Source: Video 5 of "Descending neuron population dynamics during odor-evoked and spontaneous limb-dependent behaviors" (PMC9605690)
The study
The authors record calcium in populations of descending neuron axons, which run from brain to ventral nerve cord, in tethered adult female Drosophila behaving on a spherical treadmill, and relate activity to behavior and odors.

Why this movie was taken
To look closely at one pair of ventral axons during head grooming. Three rows show three separate grooming epochs of the same animal, chosen to differ in how the front legs contact the antennae. Left: recorded 3D leg poses replayed in the NeuroMechFly physics simulation; leg-antenna collisions are marked green. Middle: side-view behavior video (camera 2). Right: two-photon coronal (x-z) section of the thoracic cervical connective, shown as %ΔF/F of GCaMP6s (blue low, red high; color bar marked 500 and 1000), expressed with tdTomato in brain neurons (otd-nls:FLPo; R57C10-GAL4, tub>GAL80>). Bright spots are axons or tight axon groups; dashed white circles mark the pair of interest. Imaging about 16 Hz, behavior 100 fps; playback 0.25x real time. No printed clock or scale bar.

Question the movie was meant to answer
How, if at all, does activity in the two circled axons relate to leg contact with the antennae?

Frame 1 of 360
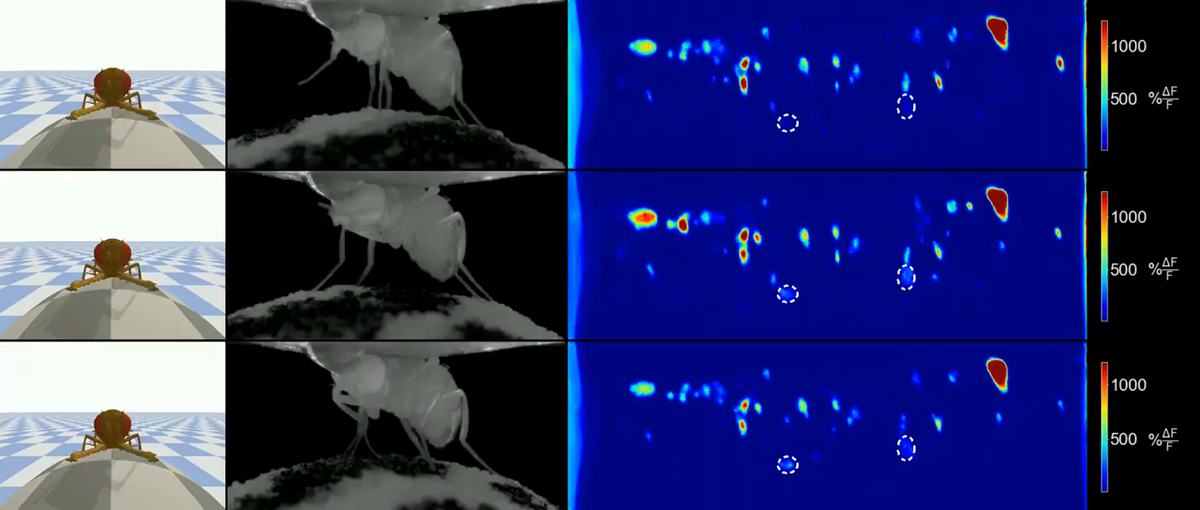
Descending neurons are the fly brain's narrow output channel: their axons pass through the cervical connective to the ventral nerve cord, whose local circuits drive the leg motor neurons. Here the connective is cut optically in cross-section, so each spot is an axon or tight bundle, and GCaMP6s reports calcium entering as it fires. During head grooming the front legs sweep the head and antennae. In other work, antennal deflection excites Johnston's organ mechanosensory neurons, which can recruit descending neurons that promote antennal grooming. The circled ventral pair could therefore carry a grooming command, a signal of antennal touch or deflection, or both. Comparing epochs with different contact helps separate contact from leg movement alone, though GCaMP6s decays slowly and will blur the end of any response.

At the start, the pair is nearly quiet: close to baseline in the first epoch and only faintly raised in the other two. The connective is not silent, since several dorsal axons, including one large lateral profile, are already strongly elevated in all three. No antennal collision is marked. The fly holds a front leg off the ball in the first epoch, while the simulated fly still stands in the same pose in every row, probably before replay settles.

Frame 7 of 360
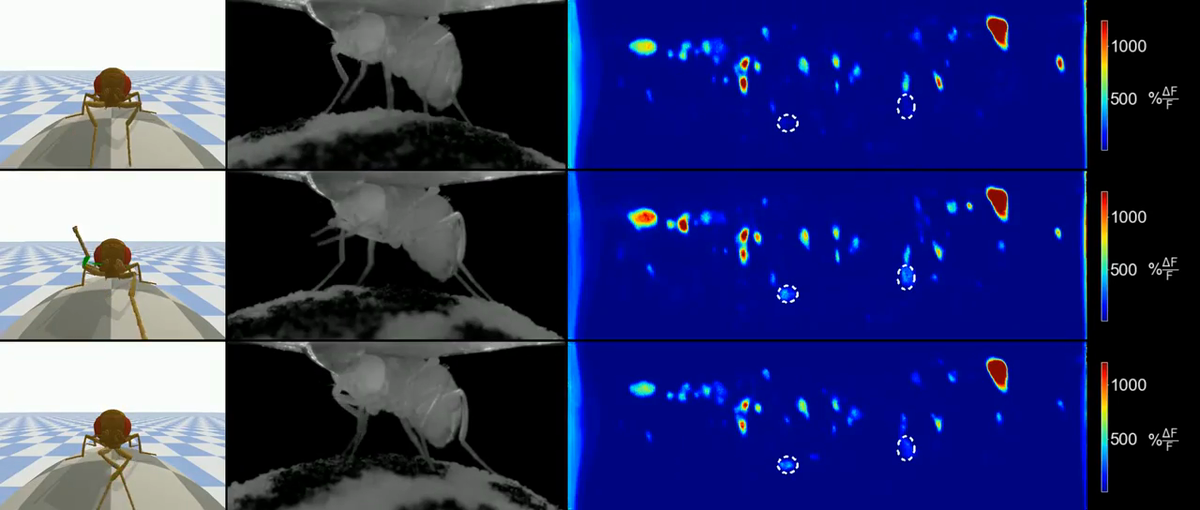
The three epochs now separate by what the front legs do, while the circled axons have not visibly responded. In the first, the fly lowers its raised front leg onto the ball and the pair stays near baseline. In the second, the front legs work at the head while the other legs support the body, and the replay flags collisions beside the head on one side, then the other, then back. In the third, the front legs cross below the head, as in leg rubbing, which clears debris collected from the head. A brief flag there falls between the legs, so not every flagged contact involves an antenna.

The pair remains only faintly raised in the second and third epochs, even as contact begins in the second. This does not yet argue against touch encoding: at slowed playback the interval probably spans only one or a few calcium images, too little for GCaMP6s to rise much. The unchanged dorsal axons fit that limit.

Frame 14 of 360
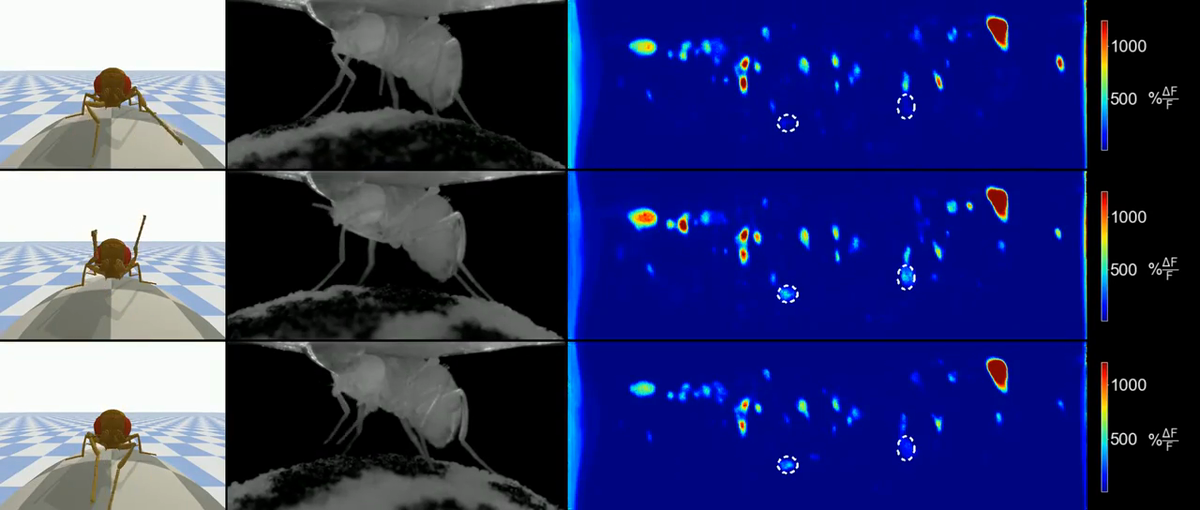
In the second epoch the fly goes from using one front leg at a time to lifting both beside its head. Both circled axons there begin a small rise, to roughly 350-380 %ΔF/F from about 260-270 at the start. The rise is similar in the two and larger than the scatter of the quiet pair in the first epoch, but it rests on only two new calcium images. No collision is flagged once both legs are up, so the rise could be a delayed response to the earlier touches or drive for the bilateral posture. Later contacts will have to separate these.

The first epoch offers a useful control: the fly is still stepping, with the ball turning beneath it, and it reaches one front leg forward, clear of the head, before bringing it back down. The pair stays near baseline, so front-leg movement during stepping is probably not enough to recruit these axons. In the third, the legs keep crossing and separating below the head, consistent with rubbing, and the pair remains only faintly raised. The dorsal axons hold their earlier levels.

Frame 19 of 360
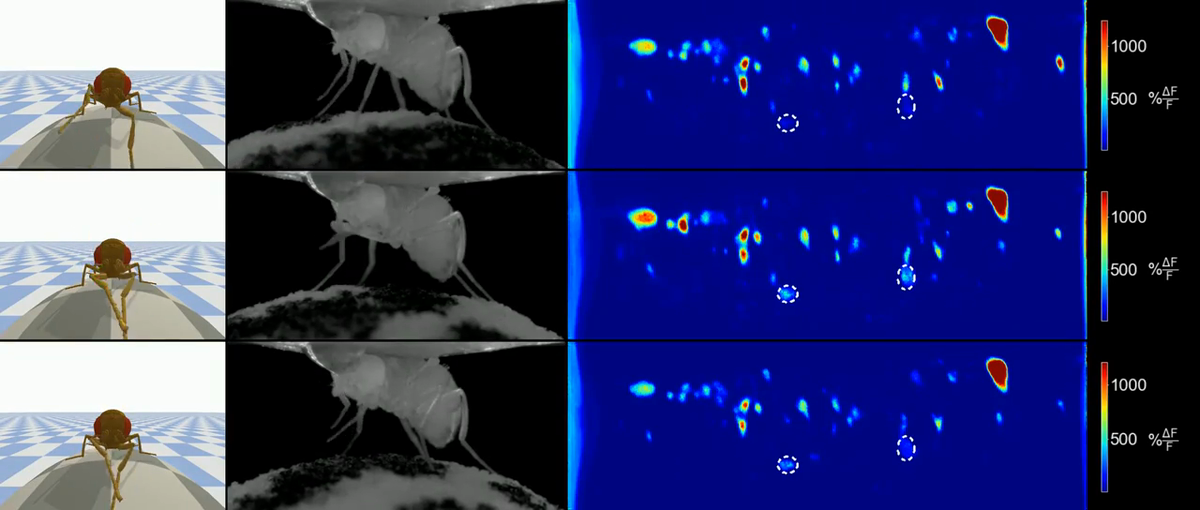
In the second epoch the fly completes a bilateral head-grooming stroke. Both raised front legs sweep down past the face, the replay flags contact first on one side and then on both, and the legs end together below the head with no flags. In this stroke contact falls on the downstroke. In other work, displacing the antenna excites Johnston's organ neurons that feed descending neurons for antennal grooming (PMC4599031), so this is when touch-related input could reach these axons.

The circled axons stay faintly raised, no brighter than before the stroke. That does not rule out a contact signal: the whole stroke fits within about one calcium image, so the pair's response can only be judged over several strokes.

In the first epoch the fly keeps stepping on the moving ball; one front leg swings outward and then back toward the midline without a flagged collision, and the pair stays near baseline, as in the earlier control. In the third, the legs converge below the head without flagged contact, consistent with continued rubbing, and the pair is unchanged.

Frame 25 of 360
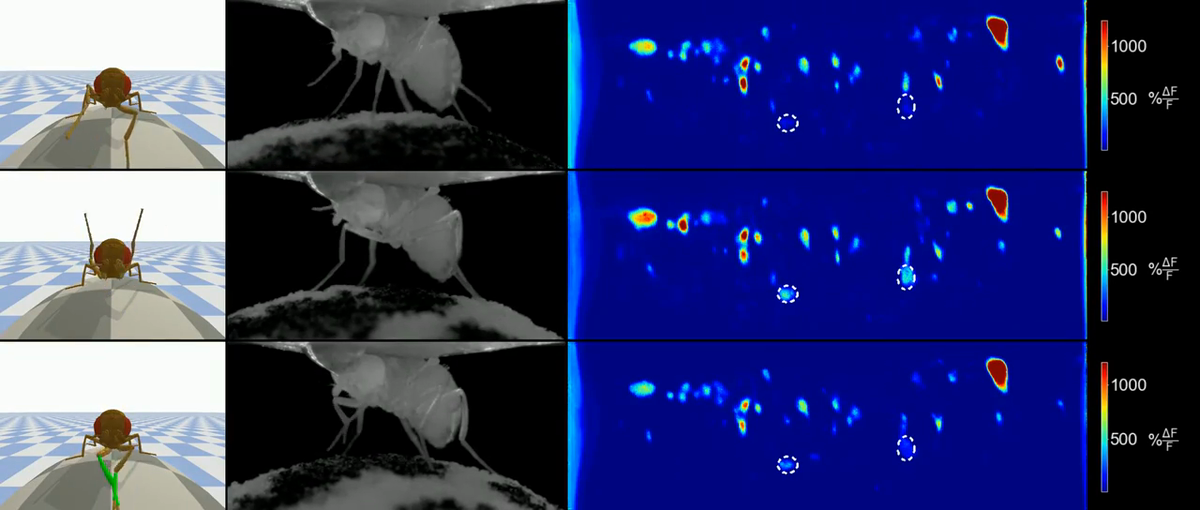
In the second epoch the fly starts another head-grooming cycle, and the circled axons continue a small, shared rise. The legs rise in sequence: contact is flagged on one side of the head, that leg lifts, then the other follows until both are raised beside the head without contact. The two axons brighten by similar amounts, to roughly 430-470 %ΔF/F, and stay so, while the dorsal axons do not brighten with them. This fits GCaMP6s summing input from repeated antennal touches, but drive for raising the legs could produce the same timing. The step rests on only one new calcium image.

The other epochs sharpen the comparison. In the first, the fly is still stepping on the turning ball: it lifts a hind leg, swings it out behind and draws it back, and the pair stays near baseline. In the third, the front legs collide with each other below the head, as expected from rubbing, yet the pair does not brighten. Contact between the legs has therefore evoked no visible response so far.

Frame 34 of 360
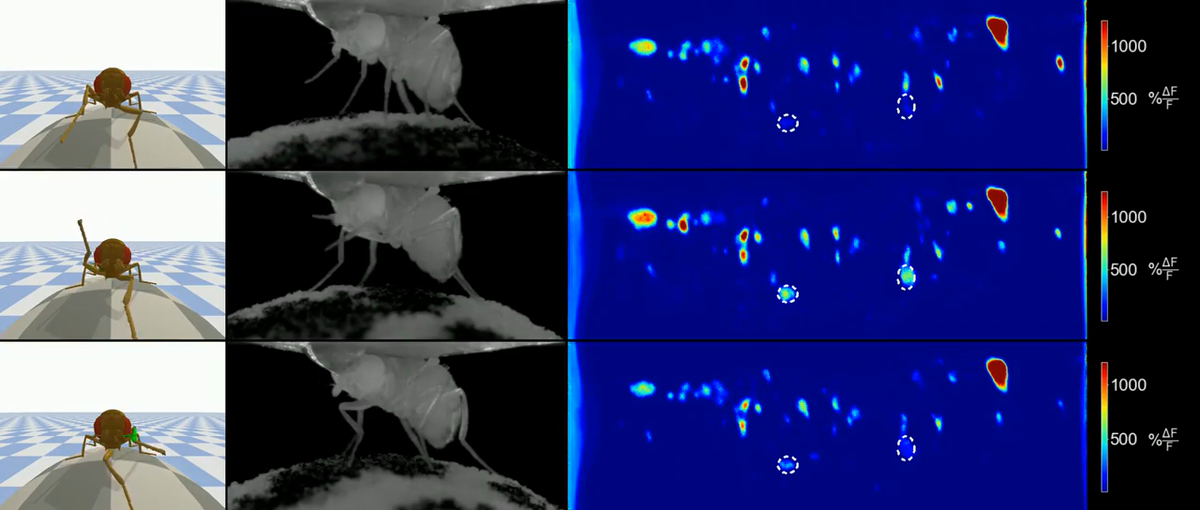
In the second epoch the circled axons take a further step up, so the rise suspected earlier now looks real. Both brighten together, to roughly 500 %ΔF/F at their centres, while the dorsal axons hold steady, which argues against tissue movement or a general change in signal. The step appears as the raised legs sweep down and the replay flags contact on both sides of the head. One side then stays in contact while the opposite leg extends below the head, and the contacting leg lifts again. Because GCaMP6s lags firing and each calcium image spans several movie frames, this step probably also reflects earlier touches or the drive for the stroke, so command and touch remain unresolved.

In the third epoch, leg rubbing gives way to a one-sided collision beside the head. The pair has not responded, but it is too early to expect it. In the first, the fly returns its hind leg toward the ball and shifts a front leg without flagged contact, and the pair stays near baseline.

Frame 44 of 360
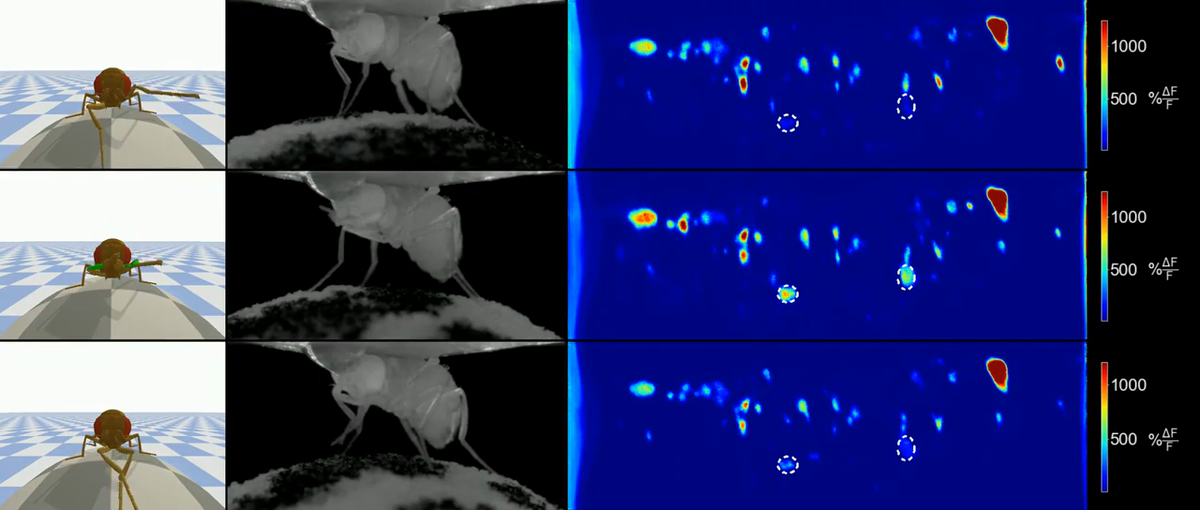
In the second epoch the circled axons keep accumulating calcium as the grooming strokes repeat. After a one-sided contact, the fly raises both front legs clear of the head and sweeps them down, one slightly ahead of the other, into contact on both sides. By the end of the downstroke the more ventral of the two axons has pulled ahead, to roughly 840 %ΔF/F at its core against about 610 in the more dorsal one. A cycle spans only about two calcium images, and GCaMP6s outlasts it, so this staircase probably sums activity over several strokes. Sustained grooming drive or repeated antennal touch could each produce it.

In the third epoch the one-sided collision ends quickly, the front legs return to crossing below the head, and the pair does not brighten. One brief contact has therefore evoked no visible response, though the wait is still short. In the first, a front leg swings out sideways without flagged contact as the fly's stepping slows, and the pair stays near baseline.

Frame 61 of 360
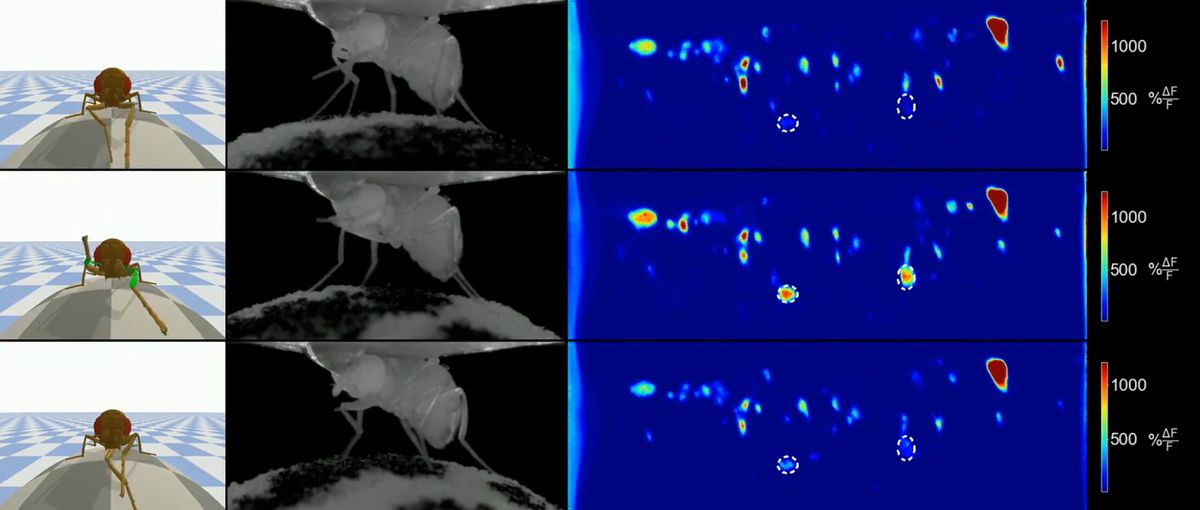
In the second epoch the circled pair keeps gaining calcium over another full grooming cycle, and both cores now approach 1000 %ΔF/F. Bilateral contact gives way to a phase with both front legs raised clear of the head, then the downstroke brings contact first on one side and then on both. The axons brighten during the contact-free phase as well as during the downstroke, so calcium is not locked to individual touches. Delayed summing of the preceding contact could explain this, as could drive that persists across the whole cycle.

In the third epoch a front leg swings outward with a second brief one-sided collision beside the head, then rejoins the other in rubbing. The pair stays faintly raised. Enough time has now passed since the first such collision to suggest that isolated one-sided contacts are not sufficient, whereas repeated or bilateral contact, or a stronger grooming command, may be. In the first, the fly stops walking: the ball comes to rest as a front leg reaches forward without flagged contact. The more ventral axon has edged up from about 100 to 200 %ΔF/F since the start while its partner stays flat, a small difference that no flagged touch explains.

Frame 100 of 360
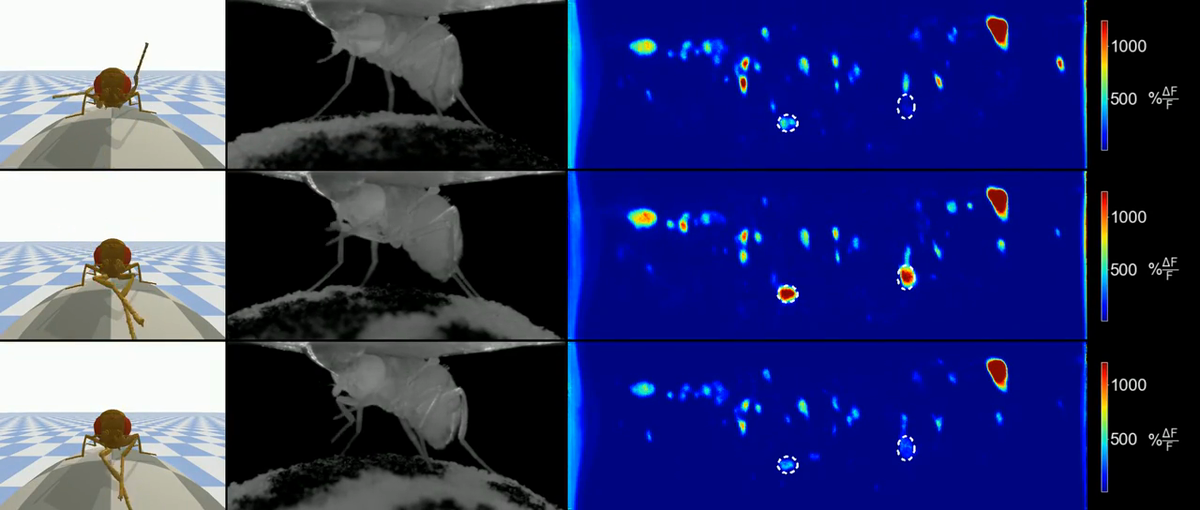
The two circled axons now separate in the first epoch, showing that each can be recruited alone. After walking stops, the fly raises both front legs and one of them repeatedly touches the same side of the head, in at least four flagged bouts. The more ventral axon climbs stepwise to roughly 480 %ΔF/F while its partner stays near baseline. A shared command to groom would be expected to raise both, so side-specific antennal input is more plausible, although the legs also move asymmetrically. The axon had reached about 240 %ΔF/F before the first flagged touch, so touch probably does not account for its earliest rise unless some contacts went unflagged.

In the second epoch, repeated bilateral strokes push both axons to about 1200 %ΔF/F, close to the top of the scale, and neither falls as the legs alternate between raised, contacting and lowered positions. In the third, leg rubbing continues, with collisions between the legs and two more brief touches on the side that is effective in the first epoch. The pair stays faintly raised, so isolated touches there still recruit neither axon. Several dorsal axons are now fading, most clearly in the second epoch, so the pair's rise is not a general change in signal.

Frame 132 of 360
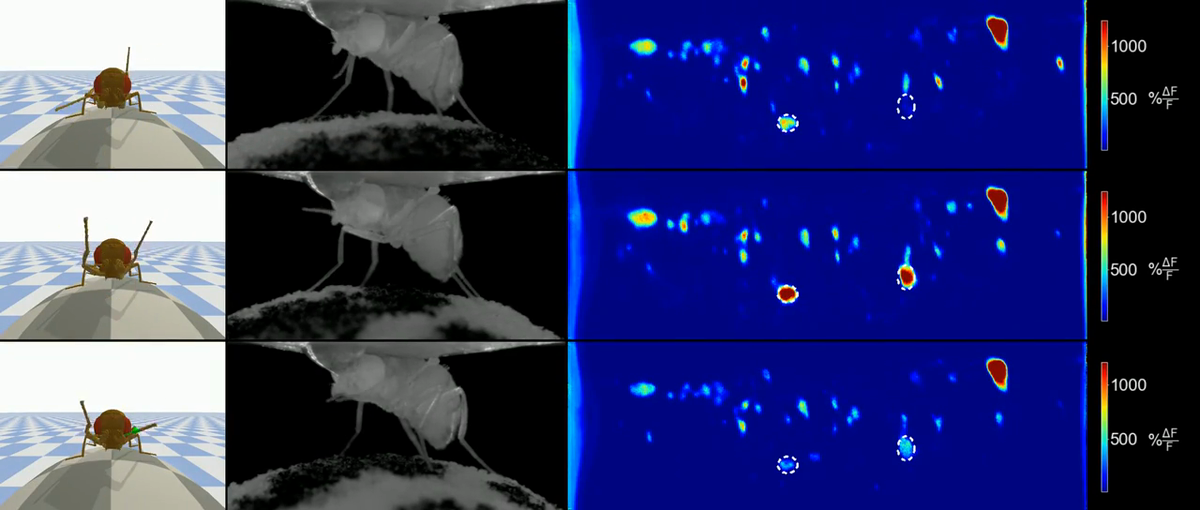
The two circled axons now show opposite one-sided responses, so each can be driven without the other. In the first epoch, one front leg repeatedly rises and sweeps down, with collisions flagged on the same side of the head. The more ventral axon climbs stepwise to about 800 %ΔF/F, consistent with GCaMP6s summing repeated touches, while its partner stays near baseline. In the third, rubbing gives way to head grooming and the more dorsal axon alone rises, to roughly 430 %ΔF/F. Its first brightening is too close to the first head contact of that bout to establish which came first.

The third epoch also complicates a pure touch account. Contact begins on the side opposite the first epoch's, switches to the first epoch's side, returns and switches again, yet the axon recruited in the first epoch does not rise. Touch must therefore be repeated, strong or well placed to recruit an axon, or one-sided motor drive contributes. Both front legs also lift together there without both axons rising, so a shared leg-raising command explains this poorly. In the second epoch, continued bilateral strokes hold both axons at the top of the scale, where further increases would be hidden.

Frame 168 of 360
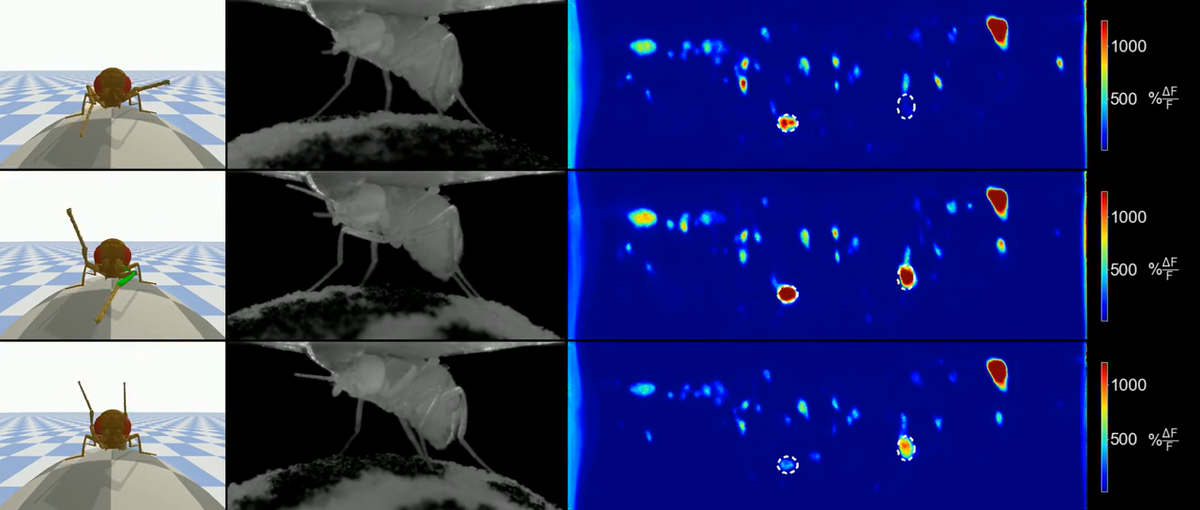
The more dorsal axon is now strongly and selectively recruited in the third epoch, making it the counterpart of the first epoch's one-sided response. It climbs stepwise to about 950 %ΔF/F while its partner stays faintly raised. Both front legs repeatedly lift almost symmetrically here, so bilateral leg elevation, or one command driving it, cannot easily explain the difference. Contact now recurs mainly on the side linked to this axon's rise, in three bouts with only one touch reaching both sides, consistent with accumulating antennal input.

In the first epoch, the more ventral axon brightens from about 800 to 1160 %ΔF/F, with its neighbour still near baseline. Through most of this climb, about 0.3 s, the active leg stays raised, dipping only part way, and no collision is flagged until one on the usual side at the end. GCaMP6s may still be summing earlier touches, brief touches may go unflagged, or one-sided drive to the raised leg may contribute; touch at the moment does not predict the rise. In the second, both axons remain at the top of the scale as grooming continues.

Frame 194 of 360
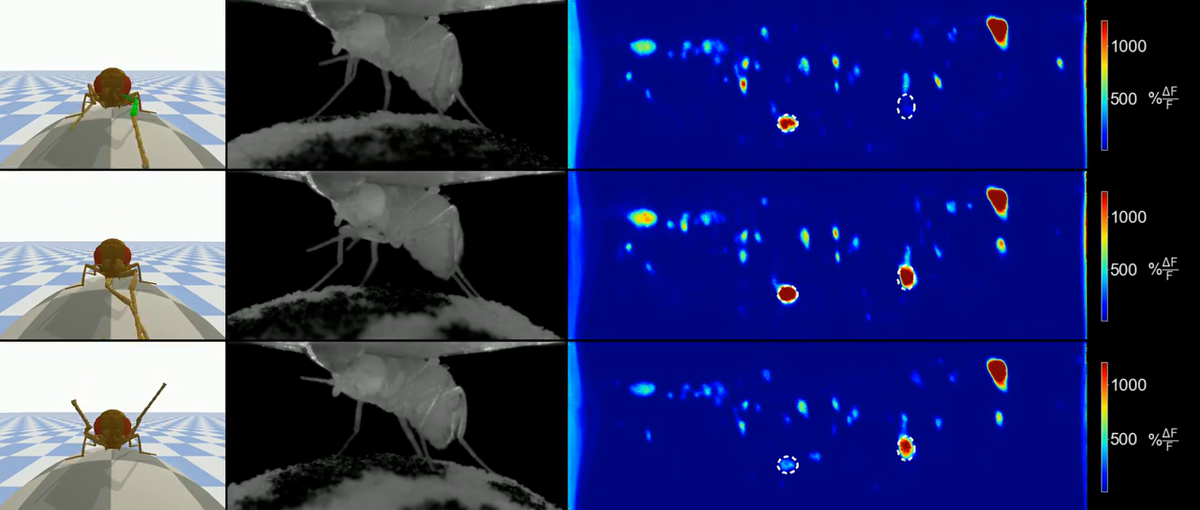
The two axons keep accumulating calcium separately, each alongside repeated contact on a different side of the head. In the first epoch, one front leg completes two raise-and-sweep cycles, and the replay flags collisions on the same side during both downstrokes but not while the leg is raised. The more ventral axon reaches the top of the scale, above 1200 %ΔF/F, and its partner stays near baseline. Regular contact in full downstrokes fits the touch account, though it does not explain the preceding rise during the raised phase.

In the third epoch, the active leg dips once without a flag, then sweeps into two collisions on the side opposite the first epoch's. The more dorsal axon climbs to about 1200 %ΔF/F, while the other remains faintly raised. Because the opposite leg stays up, those downstrokes are themselves asymmetric, so one-sided motor drive could still contribute. In the second epoch, contact falls on one side, the other and both, and both axons remain at the top of the scale.

